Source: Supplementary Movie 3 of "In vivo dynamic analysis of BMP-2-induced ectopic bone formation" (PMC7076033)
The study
The authors implant a collagen sponge carrying BMP-2, a bone-inducing protein, under the back skin of mice, then flip the skin over and image the implant site in the living, anaesthetised animal by two-photon microscopy.

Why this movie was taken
To compare bone cells with and without the drug PTH1-34 (40 µg/kg/day, 5 days/week, by subcutaneous injection, begun 1 week before implantation). Mice are Col2.3-ECFP/TRAP-tdTomato: cyan reports osteoblasts (bone-forming cells), red reports osteoclasts (bone-resorbing cells). The legend also lists blue for collagen fibres/bone (second harmonic signal), but no blue is evident in the two frames seen. Eight panels: top row BMP-2 alone, bottom row BMP-2 + PTH; columns are days 7, 10, 14 and 21 after implantation, each a separate recording. Panels are projections of image stacks. Each runs from 0 to 3 h on the printed clock, with 10 min intervals. The printed scale bar is 50 µm (the legend says 100 µm).

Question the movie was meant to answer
How do the number, shape and movement of the cyan and red cells compare between days and between treatments?

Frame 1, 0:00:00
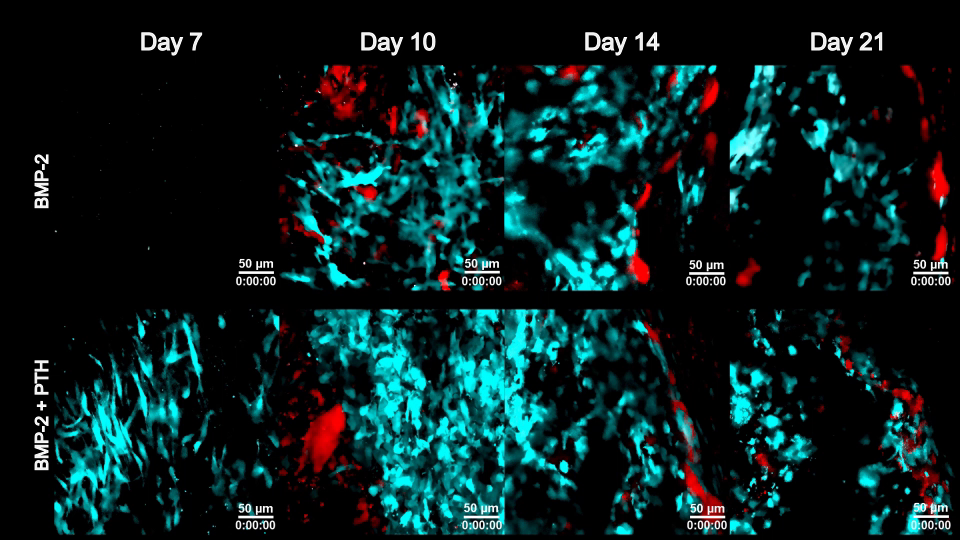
BMP-2 released from the collagen sponge recruits local progenitors and, as known from other work, drives them toward the osteoblast lineage. Mature osteoblasts switch on the Col2.3 promoter as they make type I collagen. They and their precursors also supply RANKL, which helps monocyte-lineage cells become TRAP-positive, multinucleated osteoclasts, so resorption normally follows formation. Intermittent PTH acts on osteoblast-lineage cells, favouring their differentiation and survival, and indirectly raises osteoclast formation. The recordings test whether it changes when these cells appear, and their number, shape and motion.

At day 7, BMP-2 alone shows no reporter-positive cells, although unlabelled progenitors could be present. With PTH, Col2.3-ECFP cells are already there, spindle-shaped and roughly aligned, without evident TRAP-tdTomato cells. This fits earlier differentiation; early osteoblasts in this model lie along the collagen fibres and become rounder as bone matures (PMC7604953). By day 10 both implants hold both cell types, and each has a very large TRAP-positive body, branched with BMP-2 alone and compact, about 100 µm long, with PTH; either could be one osteoclast or a cluster. PTH-treated osteoblasts are rounder and more densely packed. At day 14 osteoclasts line up along a border, probably the edge of new bone. By day 21 osteoblasts are sparser, and TRAP-positive cells are larger and fewer with BMP-2 alone, smaller and more numerous with PTH. Each panel is one field, and movement cannot yet be judged.

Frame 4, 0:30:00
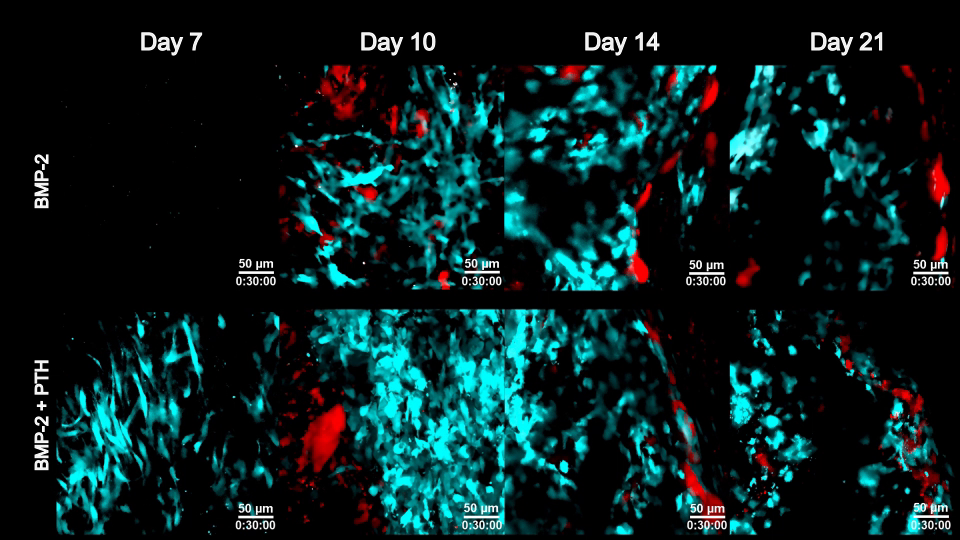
In the day-10 BMP-2 implant, TRAP-tdTomato cells of the osteoclast lineage are changing shape. A thin strand about 60 µm long lies beside a Col2.3-ECFP osteoblast at 0:00 and comes apart by 0:10. Its rear portion stays where it was as a small separate body, while the front gathers into a compact cell about 22 µm long by 0:20 and shifts some 12 µm between 0:10 and 0:30, into space where a rounded osteoblast had been visible. Either a crawling cell lost a thin link to its rear, as actomyosin contraction could cause, or two touching cells separated. Contact with an osteoblast could expose the cell to RANKL, but the movie shows only proximity. Nearby, a slender ECFP-positive cell slides about 9 µm toward a larger osteoblast. The field dims a little, so depth drift may contribute.

Most other cells hold their places. The very large TRAP-positive body in the day-10 PTH implant and the border osteoclasts at days 14 and 21 barely change, as expected of cells attached to matrix, though resorption itself is not visible. A brighter patch among the day-10 PTH osteoblasts at 0:30 could be a focus shift. No ECFP-positive cells appear at day 7 with BMP-2 alone. One field's movement cannot show a PTH effect.

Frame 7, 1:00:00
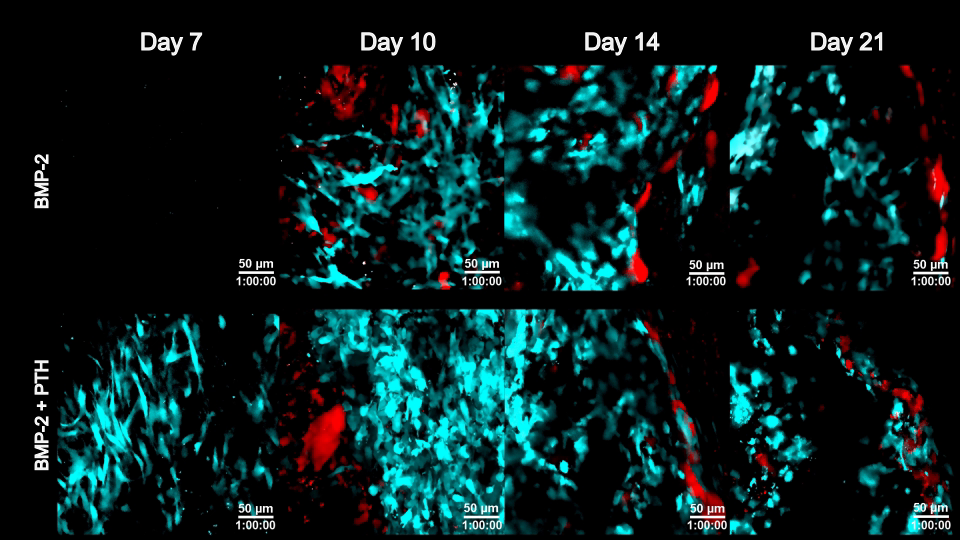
The day-10 BMP-2 implant remains the most active field. A slender Col2.3-ECFP cell keeps sliding toward a larger osteoblast and its leading end reaches it by 0:50, after which the two form one continuous outline. This may be a migrating osteoblast-lineage cell or a process making contact, though an oblique cell seen through slow depth drift would also seem to slide. The compact TRAP-tdTomato cell stays against the osteoblasts, and by 1:00 a smaller TRAP-positive body is distinct behind it, along the osteoblast it had been lying beside.

The border cells are not entirely still. With BMP-2 alone at day 14, the distinct part of a small TRAP-positive body between two larger osteoclasts vanishes between 0:50 and 1:00 while those two keep their outlines, perhaps by moving out of the imaged depth or behind an osteoblast. At day 21, the large osteoclast shows a short branch at one end and a small bead beyond the other.

In the day-7 PTH implant, the spindle-shaped osteoblasts keep their alignment and neighbours. Their slight shared brightening, in a field that is drifting, more likely reflects a depth shift than new promoter activity. The large TRAP-positive body at day 10 with PTH holds its outline.

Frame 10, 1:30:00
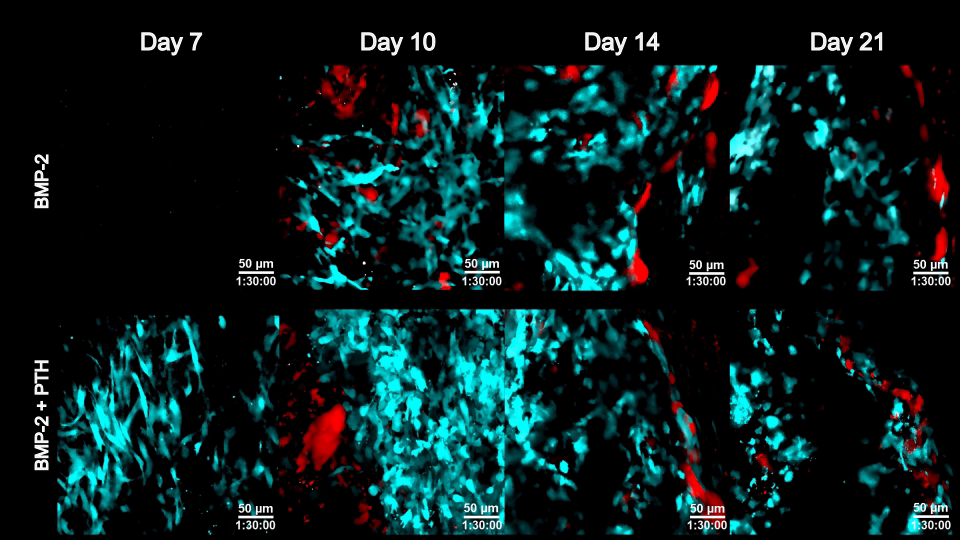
Most cells remain anchored, but TRAP-tdTomato cells make small movements in the BMP-2 implants. At day 10, the smaller TRAP-positive body advances about 10 µm along the osteoblast between 1:00 and 1:30, closing on the compact cell, which itself shifts only a few micrometres. Other TRAP-positive bodies in the field hardly move, so this is not sideways drift; it may be a motile precursor or a piece of the first cell catching up. The slender Col2.3-ECFP cell that met the larger osteoblast shortens further behind its contact.

At day 14 with BMP-2 alone, the last trace of the small border TRAP-positive body is lost under the osteoblasts, while the rod-shaped osteoclast and the larger one either side keep their outlines. At day 21, the bead beyond the large osteoclast is most prominent at 1:10 and smaller again by 1:30, so these edges fluctuate.

Intravital work in other bone describes a static, resorbing osteoclast state and a moving, non-resorbing one (PMC7604953). The cells that hold their outlines look like the static kind, but without a readout of acid secretion that remains a guess. The aligned osteoblasts at day 7 with PTH keep their neighbours, and no cell clearly divides.

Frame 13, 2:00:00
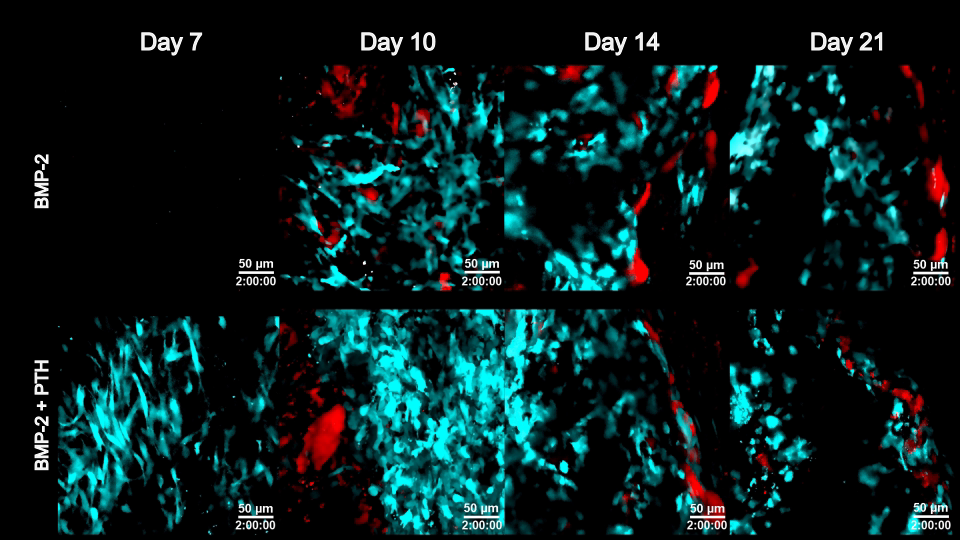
The TRAP-tdTomato cells of the day-10 BMP-2 implant reorganise around their osteoblast neighbour. The small body that had been advancing meets the compact cell by 1:40, though a projection cannot tell contact or fusion from overlap. The compact cell lengthens into a crescent along its osteoblast neighbours between 1:40 and 1:50 and keeps that shape at 2:00. Meanwhile the body left behind at the start fades, and by 2:00 another TRAP-positive body appears on the opposite side of the same osteoblast. Possibly one cell is crossing over or under the osteoblast, using actin-driven protrusion as small osteoclasts or their precursors do. The whole field is dimming, so a changing depth could have hidden one cell and exposed another.

Among the border osteoclasts, the day-21 BMP-2 cell's branch grows again, and at day 14 with BMP-2 alone a spindle-shaped osteoclast shows a more continuous thin process toward its neighbour. The very large TRAP-positive body at day 10 with PTH keeps its outline except for a slightly fuller tail. Packed osteoblasts with PTH keep their neighbours, as anchored cells would. The clear contrast between treatments is still in which cells are present and how they are arranged.

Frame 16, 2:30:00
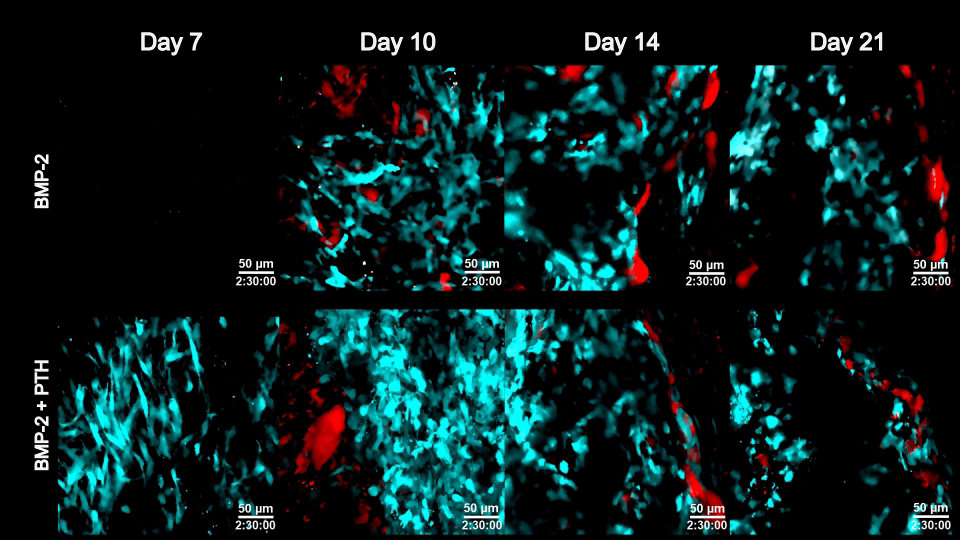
Border osteoclasts in the older BMP-2 implants remodel their edges while keeping their places. At day 21, the branch at one end of the large TRAP-tdTomato cell enlarges steadily from 2:00 to 2:30, and the bead beyond its other end grows back. At day 14, the spindle-shaped osteoclast's thin process grows stronger as the adjoining part of its body dims, as if cell contents were moving into the process. Adjacent osteoclasts change less, which favours real protrusion, although slow depth drift could add to it.

In the day-10 PTH implant, the very large TRAP-positive body keeps its outline, and the small bodies around it neither merge with it nor split from it. Precursor fusion builds osteoclasts, and intravital work in other bone has shown them dividing into smaller cells and re-fusing (PMC7938889), but this field gives no clear sign of either, and whether the body is one cell or a cluster stays open. In the day-10 BMP-2 implant, the crescent-shaped TRAP-positive cell makes no sustained advance.

Packed osteoblasts hold their contacts, which suits the slow pace of bone building: differentiation and matrix deposition take days. The differences between panels probably arose mostly before imaging began, and one field each cannot assign them to PTH.

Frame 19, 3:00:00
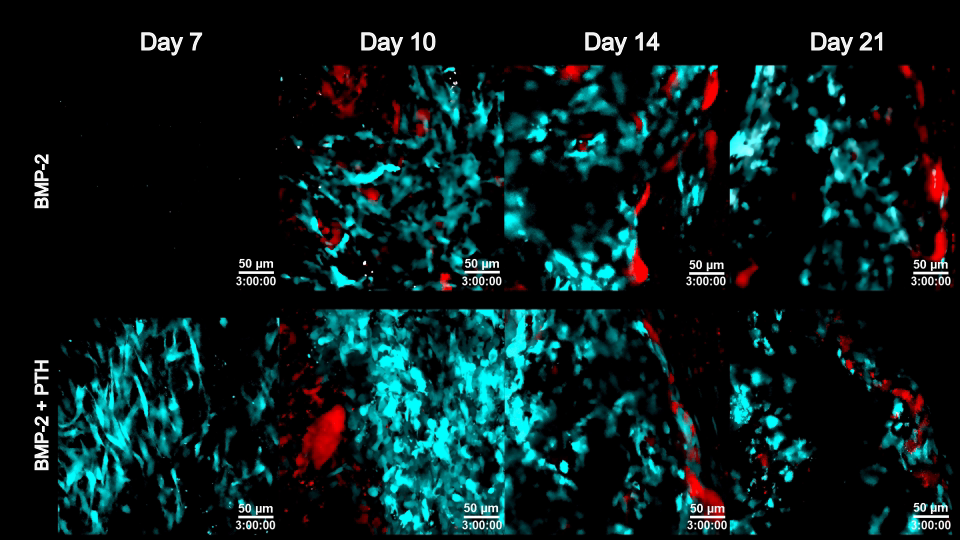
Most osteoblasts and osteoclasts end the recording among the same neighbours, with a few still changing shape. In the day-10 BMP-2 implant, the TRAP-tdTomato body on the far side of the osteoblast moves about 10 µm toward the crescent-shaped cell between 2:40 and 3:00. A nearby Col2.3-ECFP osteoblast loses the last of one process and shows one on its opposite side from 2:50. The second change could be a process extending, but the field has dimmed markedly, so a depth shift is as likely. The branch on the large day-21 BMP-2 osteoclast goes on enlarging.

At days 14 and 21 with PTH, osteoblasts stay interleaved with the TRAP-positive cells along the border, although the day-21 field fades. With BMP-2 alone at day 21, the large osteoclasts lie mostly apart from osteoblasts, touching only slivers of ECFP-positive cell. Intravital work in skull bone found that contact with mature osteoblasts restrains resorption and that intermittent PTH increases such mixing (PMC5775424). Something similar may operate here, though projected stacks cannot prove contact.

With one field per condition, the early osteoblasts at day 7 and the smaller, more numerous osteoclasts at day 21 fit a PTH effect but do not establish it. No motility difference can be securely assigned to PTH.

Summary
BMP-2 released from the sponge drives recruited progenitors toward osteoblasts, which switch on Col2.3 as they make collagen. Osteoblast-lineage RANKL then supports osteoclast formation, as known from other work. The day-to-day comparison follows that order. At day 7, only the PTH implant holds osteoblasts, spindle-shaped and aligned. By day 10 both implants hold TRAP-positive cells, and by day 14 these line a border, probably the edge of new bone. By day 21 osteoblasts are sparser.

Within the three hours most cells kept their neighbours, but some changed. In the day-10 BMP-2 implant a TRAP-positive strand came apart by 0:10. Its front became compact and later crescent-shaped, and small TRAP-positive bodies moved about 10 µm beside it. A slender ECFP-positive cell slid up to a larger osteoblast by 0:50. With BMP-2 alone, a small border TRAP-positive body disappeared at day 14 around 1:00, a spindle-shaped osteoclast there strengthened a thin process, and a large day-21 osteoclast grew a branch. No division, death or fusion was demonstrated. Bone formation takes days, so most differences between panels were probably established before recording began.

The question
The movie answers partly. Number and shape are visible from 0:00. PTH shows osteoblasts at day 7, when BMP-2 alone shows none, and denser, rounder ones at day 10. TRAP-positive cells are larger and fewer at day 21 with BMP-2 alone, smaller and more numerous with PTH. With one field per condition, these differences fit a PTH effect but do not establish it. The conflicting scale bars also leave absolute sizes uncertain.

For movement, the typical TRAP-positive displacement is about 0.5–0.6 µm per 30 min with BMP-2 alone and 0.2–0.4 µm with PTH at days 10, 14 and 21. That direction agrees with the group's own report that intermittent teriparatide (PTH1-34) reduced osteoclast shape changes in ectopic bone (PMC7604953). However, osteoblasts in the same fields show a similar difference, and the day-10 BMP-2 field dims by roughly a quarter (ECFP) to 40% (TRAP), so drift could explain it.

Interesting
1. Osteoblast–osteoclast mixing may change with stage. At day 10, over half of the TRAP-positive area lies within 10 µm of osteoblast signal with BMP-2 alone but only about a tenth with PTH. By day 14 this has reversed (about half versus nearly nine tenths), and at day 21 it is about a quarter versus three quarters. PTH might alter coupling over time. Confidence is low, because field choice could explain it. Measure distances in three dimensions across several implants.

2. The mobile day-10 TRAP-positive cells are small or slender, while larger osteoclasts stay in place and only remodel their edges. The mobile ones may be precursors or non-resorbing osteoclasts. Movement of the small bodies is fairly convincing because neighbouring TRAP-positive cells stay put; their identity is uncertain. Count nuclei with a nuclear reporter and add a pH-sensitive bone probe to detect acid secretion.

3. A pale streak persists within a large day-21 BMP-2 osteoclast, carrying both signals. It could be engulfed osteoblast material, an overlying osteoblast or autofluorescence; saturation of the TRAP signal alone would not produce it. The movie does not favour one. Single optical planes, spectral separation and lysosome labelling would distinguish these.

